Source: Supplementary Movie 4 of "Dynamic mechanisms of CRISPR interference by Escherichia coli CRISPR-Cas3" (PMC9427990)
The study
The authors rebuild the E. coli type I CRISPR system from purified proteins (Cascade with its crRNA, and the helicase-nuclease Cas3) and test how it acts on DNA, using cleavage assays, binding assays and high-speed atomic force microscopy (hs-AFM).

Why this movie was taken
It belongs to the hs-AFM experiments on Cas3 added to Cascade on a dsDNA of about 645 bp, with one target site 219 bp from one end and 423 bp from the other. The text links it to tests in which a stronger tapping force is used to remove protein from the DNA; "normal force" labels the gentler imaging. These were probably premixed complexes on APTES-mica without ATP, but the caption does not confirm this. No fluorescence: brighter means taller. By the related figure's colours, magenta and cyan triangles mark the two DNA ends and green the Cascade complex; the open white triangle marks a DNA position to examine. Last printed clock 12.21 s; frame interval and scan size are not stated for this movie, and magnification may change.

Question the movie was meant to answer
What do the DNA and the bound protein look like before and after stronger force, and does DNA height or continuity differ at the binding site?

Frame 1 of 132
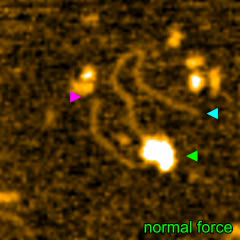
Cascade is a multi-subunit protein complex that uses its crRNA to find a matching DNA site beside a PAM. It pairs the crRNA with the target strand and displaces the other strand as an R-loop. In other work, this R-loop recruits Cas3, which nicks the displaced strand and, when ATP is present, unwinds and degrades the DNA [PMC7074321]. Without ATP, as is probable here, Cas3 could nick but not travel along the DNA by its helicase. The experiment will tap harder to strip off the protein and examine the DNA it was covering.

At gentle force, a single DNA molecule lies on the surface with a tall protein complex on it. The complex sits between a shorter, gently curved arm and a longer arm that folds back in a hairpin-like turn. The longer arm is about twice the length of the shorter, as expected for Cascade on its target (423 versus 219 bp). Both arms meet the complex from the same side, so the DNA probably bends sharply there, as Cascade is known to cause. The complex has a small side lobe that could be Cas3, but its height is saturated, so shape alone cannot establish this. A separate, much lower protein lump lies between the two arms just beside the complex; it could be loose Cas3, a Cascade subunit or debris. Both arms look continuous, but the protein hides the target site, so a nick or gap there cannot be judged yet.

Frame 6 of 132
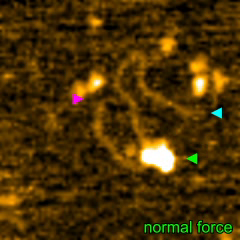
Cascade stays locked on its target while the DNA arms on either side move slightly on the surface. The tall complex remains at the junction of the same short and long arms, neither arm steadily shortens, and no loop grows from the complex. This is what a stable R-loop should look like without ATP-driven reeling by Cas3, although so short a stretch cannot rule out slow or stalled activity.

The arms are held more loosely. The long arm's hairpin turn briefly swings open sideways, then returns to nearly its original path, and the free end of the short arm now appears to hook toward the long arm. Thermal motion of weakly adsorbed DNA, perhaps helped by the scanning tip, probably explains both. Part of the long arm also faded and then reappeared, so that was a momentary loss of contrast, not a cut. The complex's outline varies between scans, so its side lobe remains weak evidence for Cas3, and the target site is still covered.

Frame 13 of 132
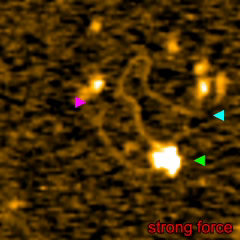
Harder tapping has begun to disturb the complex, but Cascade still holds its target. In one scan under strong force the protein breaks into horizontal streaks, with only part of it standing tall. In the next scan it is a single tall mass again, so most of the protein was not lost. The tip probably pushed or tilted it during that scan, and it then settled back. R-loop pairing along the crRNA, together with Cascade's grip on the DNA, probably explains this resistance.

The complex returns somewhat more compact on the side facing the short arm and shifted slightly away from it. It may have reoriented or lost a loosely held piece, possibly Cas3, but saturated height cannot separate these. The short arm now meets it through a faint stretch, which is not evidence of a cut given the rougher background. A faint thread beside the complex is equally uncertain. Both arms keep their overall paths, and the target site remains covered.

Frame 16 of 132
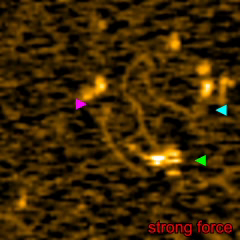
Repeated hard tapping is now taking the protein complex apart in place, and Cascade's hold on the target looks less secure. A small piece first separates from the body on the side where the short arm enters, and a low remnant stays there in each later scan. The main mass remains tall for two scans, then breaks into thin streaks with only a small part still high. The separated piece could be Cas3, a Cascade subunit or a displaced part of the same assembly; height cannot tell them apart.

The streaks probably mean that protein is being pushed or knocked loose as the tip passes. The complex recovered from similar streaking earlier, so the next scans must show whether this loss is permanent.

Both DNA arms keep their paths, so the force acts mainly on the protein. The short arm can now be followed close to the complex, which makes its earlier faintness more likely poor contrast than a cut. Protein remnants still obscure the target site, so its continuity remains unknown.

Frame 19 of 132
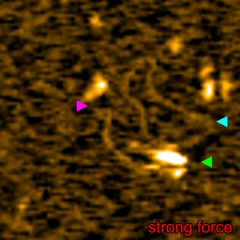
Cascade has not been stripped from its target: the assembly stands tall again in the next scan, and over the following two its tall part broadens into an elongated mass. The earlier reading that the complex was coming apart in place was too strong, because most of the streaking was reversible. The tip probably tilts or flattens a protein that stays anchored, plausibly through R-loop pairing and Cascade's DNA contacts, and the protein then springs back.

The small piece near the short arm's entry is different. It stays separate from the main body in every scan and now stands taller, so the assembly has lasting internal damage or rearrangement. It could be Cas3 or a Cascade subunit, still held by DNA or stuck to the surface.

Both arms keep their general courses. The long arm reached the protein one scan ago but now fades just short of it, as does the short arm. With such weak contrast this is not evidence of a cut, and the target remains covered.

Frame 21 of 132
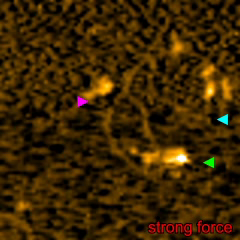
The protein assembly is losing height at the target under continued hard tapping, though some of it still holds on. Its broad tall body first shrinks to a narrow bar, then becomes a low mass with one small high spot at the end farthest from the DNA arms. Lower material extends from it toward the short arm, perhaps flattened or displaced protein. This scan is less streaked than earlier ones, so the loss looks more like stripping or collapse than tilting. Neighbouring protein lumps on the surface also look lower, however, so stronger compression or changed contrast probably contributes, and the complex has recovered before.

The detached piece sinks to a faint bump, so its earlier gain in height was not lasting.

The long arm visibly ran into the protein one scan ago, making its earlier gap there probably lost contrast. Its outer stretch has now faded into a noisier background, which is not evidence of cutting. Protein still covers the target.

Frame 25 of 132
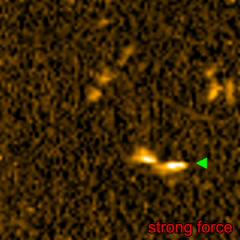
The protein on the target is now being split rather than simply stripped away. Its tall part returns, flattens into low streaks, then recovers as a compact mass before appearing as two tall bodies joined by lower material. The height loss described last time was therefore not lasting removal. The new body lies on the side facing the DNA arms, close to where a separate low lump has sat beside the complex since the start, and away from the piece that came loose under the main mass. Protein pushed from the complex has probably piled up there, perhaps onto that lump. This could be Cas3 separating from Cascade or Cascade itself coming apart, and one scan cannot show whether the split will last.

A neighbouring protein lump near the short arm's free end also divides and stays divided for three scans, so the tip can probably break up protein that is not on the target.

The short arm and inner long arm fade almost into the background in single scans, while the long arm's outer end becomes traceable again. Taken together, these scans still show both arms faintly on their earlier paths, so the fading is lost contrast rather than DNA cutting or displacement. The target is still covered.

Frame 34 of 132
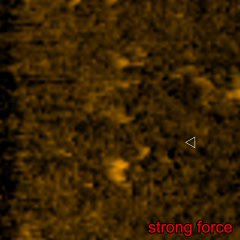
Strong tapping now pulls the protein off the target, in stages. The two bodies first merge again under heavy streaking, so their split was not a lasting separation of Cas3 from Cascade. The mass then draws away from the place where the complex had stood, becomes briefly tall and compact, and breaks into low fragments. The largest remnant finally lies well away, a larger shift than that of the neighbouring lumps, so drift alone does not explain it, while a smaller fragment stays nearer the target. The tip has probably broken the contacts holding Cascade to the DNA and dragged protein across the surface. Whether the crRNA pairing also came apart cannot be seen.

The DNA is still there, but its contrast reverses. Over successive scans first the short arm and inner long arm, then the long arm's outer stretch, read lower than the surrounding mica, so dark lines follow their earlier paths. Soft DNA is probably pressed down by the tip, or the height signal is distorted along it. A dark line also appears between the dragged protein and the marked position. This could be target DNA already free of the main mass, but the reversed, broken contrast cannot show whether it is intact, nicked or cut there. The neighbouring lumps flatten too, so some of the protein's height loss is probably compression.

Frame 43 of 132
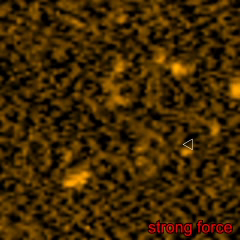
The protein stripped from the target is now stuck to the surface away from it, so its detachment looks lasting. The largest remnant flattens, reappears further from the target as a taller body with small pieces beside it, then stays in about the same place over the later scans. Because it shifted while neighbouring lumps largely held their positions, the tip probably pushed it there before it stuck to the mica. A smaller fragment of the complex stays behind near the marked position through most scans. These pieces could be Cascade subunits, Cas3 or both, and crRNA may remain with them.

The DNA has moved too. Its inner long arm, first seen again as a dark line, now runs from near the fold to the marked position, away from its earlier path, so the tip or the departing protein probably dragged the target across the surface. As several lumps regain height, the DNA's contrast turns back to normal. In single scans it shows only as brief faint threads, but the last few together trace the long arm to the marked position and a sharp turn there into the start of the short arm, around the small fragment. That argues against a wide break, although a nick or small gap could not be seen in this coarse background.

Another small fragment wanders between scans and ends beside the marked position. It is probably loose debris, and its proximity alone does not show that it has rebound the DNA.

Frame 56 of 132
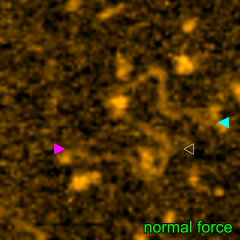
The target DNA has survived the loss of most of its protein and is still joined across the site where Cascade sat. It can be followed faintly during the last strong-force scans, then clearly at normal force: the long arm folds back as before, passes a protein lump, reaches the marked position, turns sharply and continues into the short arm. The arms keep roughly their two-to-one ratio (about 1.9) and the total length has not fallen, so this is the former target and the earlier gaps were lost or reversed contrast.

This argues against a wide double-strand break, but a nick would not show: Cas3 could have cut the displaced strand while the other held the ends together. No clear drop in height marks the site. The persistent bend could be left from Cascade, or an R-loop or surface adhesion could hold it.

Protein has not been cleared entirely. The lump inside the bend has grown more distinct, and because a fragment has been there since the complex broke up, it is probably a remnant of that complex. The wandering fragment has moved away from the site, supporting loose debris. The DNA otherwise makes only small shifts.

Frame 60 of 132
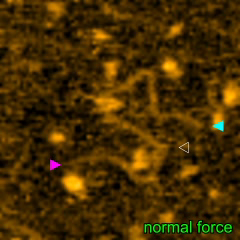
The target DNA stays joined after most of its protein has gone, and gentle imaging now lets its short arm move on the mica. Its free end swings toward a neighbouring protein lump, returns, then swings again, while its path to the target remains traceable. This back-and-forth is what thermal motion of weakly held DNA would produce; pulling by a motor should shorten an arm, and neither arm does so. A small protein lump that had touched this end is now separate from it, so that contact was probably incidental.

The bend at the former Cascade site persists and looks more angular, perhaps because of a remaining R-loop, a nick-softened hinge or local adhesion. The stretch between this corner and the short arm becomes broader and fainter in the latest scan, but not consistently across scans, so it shows neither a gap nor an open strand. Protein inside the bend stays put, and no tall complex re-forms on the site. The lump at the long arm's fold changes outline repeatedly, suggesting loosely held protein.

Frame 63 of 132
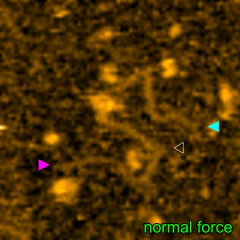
The DNA remains one connected molecule across the former Cascade site, and most of its motion is now a flexing of the short arm near the target. The stretch leaving the corner, broad and faint last time, sharpens again over the next two scans, so its widening was probably DNA motion or scan noise rather than a lasting opening of the strands. Just beyond it, the short arm's rounded turn below the trapped protein narrows into a V, then is less clear in the latest, noisier scan. Weakly held DNA sliding and bending on the mica would explain this.

A faint spur below the turn is too weak to call a second strand or a freed flap. The sharp corner at the target persists, so its cause, whether R-loop, nick or adhesion, is still open. Neither arm shortens and no tall complex returns, so nothing suggests Cas3 reeling. Most of the remaining shift is shared with neighbouring protein, as drift would produce.

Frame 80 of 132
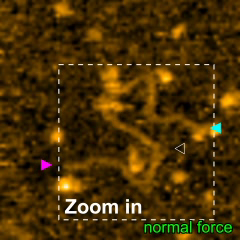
The DNA remains one connected molecule through the former Cascade site, but a local weakness is emerging there. The long arm keeps its folded path into the corner at the target. Single scans are too noisy to judge its height, yet the later ones taken together show the long arm dropping to roughly two-thirds to three-quarters of its usual signal just before the corner, then recovering in the short arm. A nick with a short single-stranded or frayed stretch could do this, but a residual R-loop or the tip's tracking of so sharp a bend could too. Over the same scans, low material links the trapped protein to the DNA beside the corner. The short arm fades in some scans but ends up clearly traceable, so those losses were contrast, not cutting, and its turn is a broad, rounded U again, so the earlier V was reversible flexing.

Elsewhere loose protein jostles around the DNA. One small lump comes close beside the corner in the first scan after the last note, then moves back. Another arrives beside the long arm's free end, moves off toward the target, and a lump is then back at the end. These are probably weak, nonspecific contacts rather than Cas3 rebinding or travelling along the strand, since the arm does not shorten and no tall complex re-forms. The lumps at the long arm's fold keep rearranging without unfolding it.

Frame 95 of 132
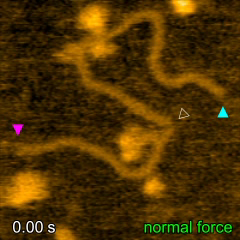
The former Cascade site shows a local weakness in its DNA that is clear in a closer, sharper view. The long arm dims and thins at the corner, then continues into the short arm at a tight angle of nearly 90°. This matches the drop found by combining the wider scans, so it is unlikely to be one-scan noise. It could be a stretch of lower DNA: single-stranded, nicked and frayed, or a tiny gap. A nick could act as a flexible hinge and explain the persistent bend, since intact duplex resists so sharp a turn. Tip tracking at the corner would recur in both views, so it cannot be excluded.

Elsewhere both arms are smooth and continuous, and the long arm shows no shortening. Its free end is now bare of the protein lumps that had touched it, supporting loose contact. The protein inside the bend extends a bridge, nearly as tall as the DNA itself, to the DNA just beyond the corner. It may be a leftover subunit still touching the DNA, or a strand running from the protein. The new view follows a pause on one scan, so the changes between views cannot be timed.

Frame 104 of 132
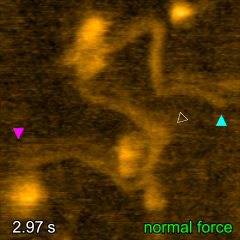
The DNA stays joined at the former Cascade site for the first two seconds. The corner remains pointed, at about 85–90°, and weaker than the arms. Each closer view appears to blend several scans, so neighbouring views are not independent repeats; the stronger support is that the dimness is also present in the earlier wide scans. A short single-stranded or frayed stretch at a nick stays plausible, though tip tracking at so sharp a bend could also repeat. The protein's bridge persists at about the height of the DNA while that protein narrows, so it is not simply a loose edge of the protein; it may be a strand or an attached subunit.

Away from the target, the long arm's outer bend tightens from a rounded curve of about 130° to nearly a right angle. The argument that the sharp corner suggests a nick is therefore weaker, because surface adhesion can probably also hold DNA sharply bent.

By 2.6–3.0 s both arms broaden, fade and partly double, while neighbouring proteins shift the same way; a shift of the field during the blended scans explains this better than strand separation. The corner's dip is lost in that blur, so it cannot be judged now. The lumps at the fold merge, perhaps by the same effect. Neither arm shows progressive shortening.

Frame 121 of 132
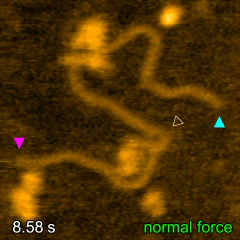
The DNA is still one molecule through the former Cascade site, and the target corner behaves differently from the rest of the duplex. Both arms sharpen into single lines by 3.3 s, confirming that their doubling was blur. The long arm's outer bend, about 105° until about 5 s, opens to about 120° in a smoother S by 6–8 s, then starts to tighten again. The target corner stays at about 80–90° throughout. The outer bend's opening is modest, so adhesion remains a good explanation for bent DNA here, and the corner's persistence alone says little about a nick.

The more telling difference is height. From about 4.3 s the long arm again drops to about 70–85% of its usual signal just before the corner, whereas the outer bend mostly keeps about 90–100% even when tight. That favours a local change in the DNA, such as a nicked or single-stranded stretch, although the target corner is sharper, so tip tracking is not excluded. The final view is blurred and the corner looks broad. The bridge from the trapped protein to the DNA by the corner persists, slightly lower than the DNA at times; it could be a freed strand or part of the protein.

The protein beside the short arm's free end stretches into two lobes from about 7.6 s and reaches close to the DNA. It is probably a loosely held aggregate rearranging, since neither arm shortens as Cas3 reeling would require.

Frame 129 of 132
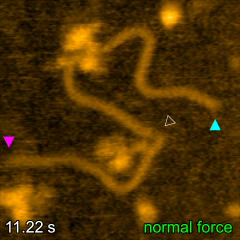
The DNA stays in one piece, and the former Cascade site still shows its local weakness. As the view clears, the corner sharpens to a point, and the long arm dims to about 70–80% of its usual signal just before it while both arms stay more evenly tall. The views blend several scans, so this run is not many independent repeats, but the same drop was present before the blur and in the wide scans. Such persistence fits a short single-stranded or frayed stretch at a nick, possibly left by Cas3 on the displaced strand, better than scan noise. Tip tracking at so sharp a bend, a residual R-loop or a tiny gap remains possible.

The trapped protein splits into two lobes by 9.9 s, and the outer lobe then sinks. A strand-like bridge from the protein, about as tall as the DNA, still reaches the DNA by the corner: it could be a freed strand held by leftover protein, or just a protein arm.

The long arm's outer bend tightens again to about 105°, so its earlier opening was reversible. The short arm's turn pulls clear of the trapped protein and narrows toward a V, again flexing. The aggregate near its free end spreads away. Neither arm shortens.

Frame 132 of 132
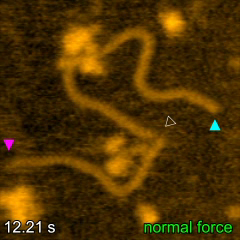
The DNA ends the movie as one connected molecule with a weak point at the former Cascade site. To 12.21 s the long arm stays at about 70% of its usual signal just before the sharp corner, then continues into the short arm, while both arms stay smooth and more even in height. These last views share much of their data, so they add little new; the weight comes from the drop having been present in the earlier views as well. That favours a short single-stranded or frayed stretch, plausibly at a Cas3 nick, over scan noise. A residual R-loop or tip tracking at the bend remains possible, and height alone cannot identify a nick or show that Cas3 made it.

The trapped protein resolves into two compact lobes by 11.88 s and stays split, so the outer lobe's sinking was temporary; these are probably loosely joined remnants. Its bridge toward the corner is now somewhat lower than the DNA, its identity unresolved. The aggregate near the short arm's end draws in its extension, so its spreading was also reversible. Neither arm shortens and no tall complex returns, so nothing here suggests Cas3 reeling, as expected if ATP is absent.

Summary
Cascade uses its crRNA to pair with one strand of a DNA target and displaces the other as an R-loop. In other work, Cas3 is recruited to nick that displaced strand, then unwinds and degrades the DNA if ATP is present [PMC7074321]. At frames 1–10, under gentle force, a tall complex sits between DNA arms in a roughly 2:1 length ratio, as expected for the target. Stronger tapping, from frame 11, repeatedly flattens and splits the protein, but it recovers until about frames 26–34, when it is dragged off in pieces. During this the DNA briefly reads lower than the mica and its target moves to a new place, but combined scans at frames 40–44 already trace it through the site. By frames 51–56, at normal force, it is clear, with a protein remnant inside its bend. Early frames have no clock. In the closer view (0.00–12.21 s, frames 95–132), where each image blends several scans, the arms flex, the DNA blurs at 2.6–3.0 s, and the target corner stays near 80–90° and dimmer than the arms. Neither arm progressively shortens, so Cas3 reeling is not seen, as expected if ATP is absent.

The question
The movie answers it partly. Before strong force (frame 1), the DNA has a tall complex whose saturated height hides the target. Afterwards (frame 56) that complex is gone and the DNA still connects both arms at about its former total length, which argues against a wide double-strand break. At the binding site, combined scans show no clear drop at frames 52–65, but a drop to roughly 65–75% of the arm's signal just before the corner at frames 66–79. The closer view shows a similar drop for most of its length, apart from the blur. A short single-stranded or frayed stretch at a Cas3 nick is plausible, but an R-loop, tiny gap or tip tracking remains possible. Harder tapping could also have damaged the DNA.

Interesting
First, the long arm dims just before the target corner, while its own outer bend mostly keeps 90–100% of its signal even at about 105°. This could be a nicked or single-stranded stretch. Confidence is moderate for the dimming, low for the cause, since the target corner is sharper and brightness is not calibrated height. Compare height and bend angle on DNA with Cascade alone, nuclease-dead Cas3, a ligated nick and RNase H treatment.

Second, a bridge about as tall as the DNA links the trapped protein to DNA near the corner (combined frames 66–79, then frames 95–132). The protein can be followed there since the complex broke up, so it is probably a remnant. The bridge could be a freed strand held by that remnant, or a protein arm. Confidence is moderate that it is there, low on its identity. Add single-strand-binding protein, or use a single-strand nuclease, and look for a change in the bridge.

Third, the complex recovers repeatedly from flattening before leaving the target. Cascade may be anchored by R-loop pairing and deform reversibly. Confidence is moderate that it recovers, low on the mechanism, since compression and poor contrast contribute. Measure survival against calibrated force with full and mismatched crRNA targets.

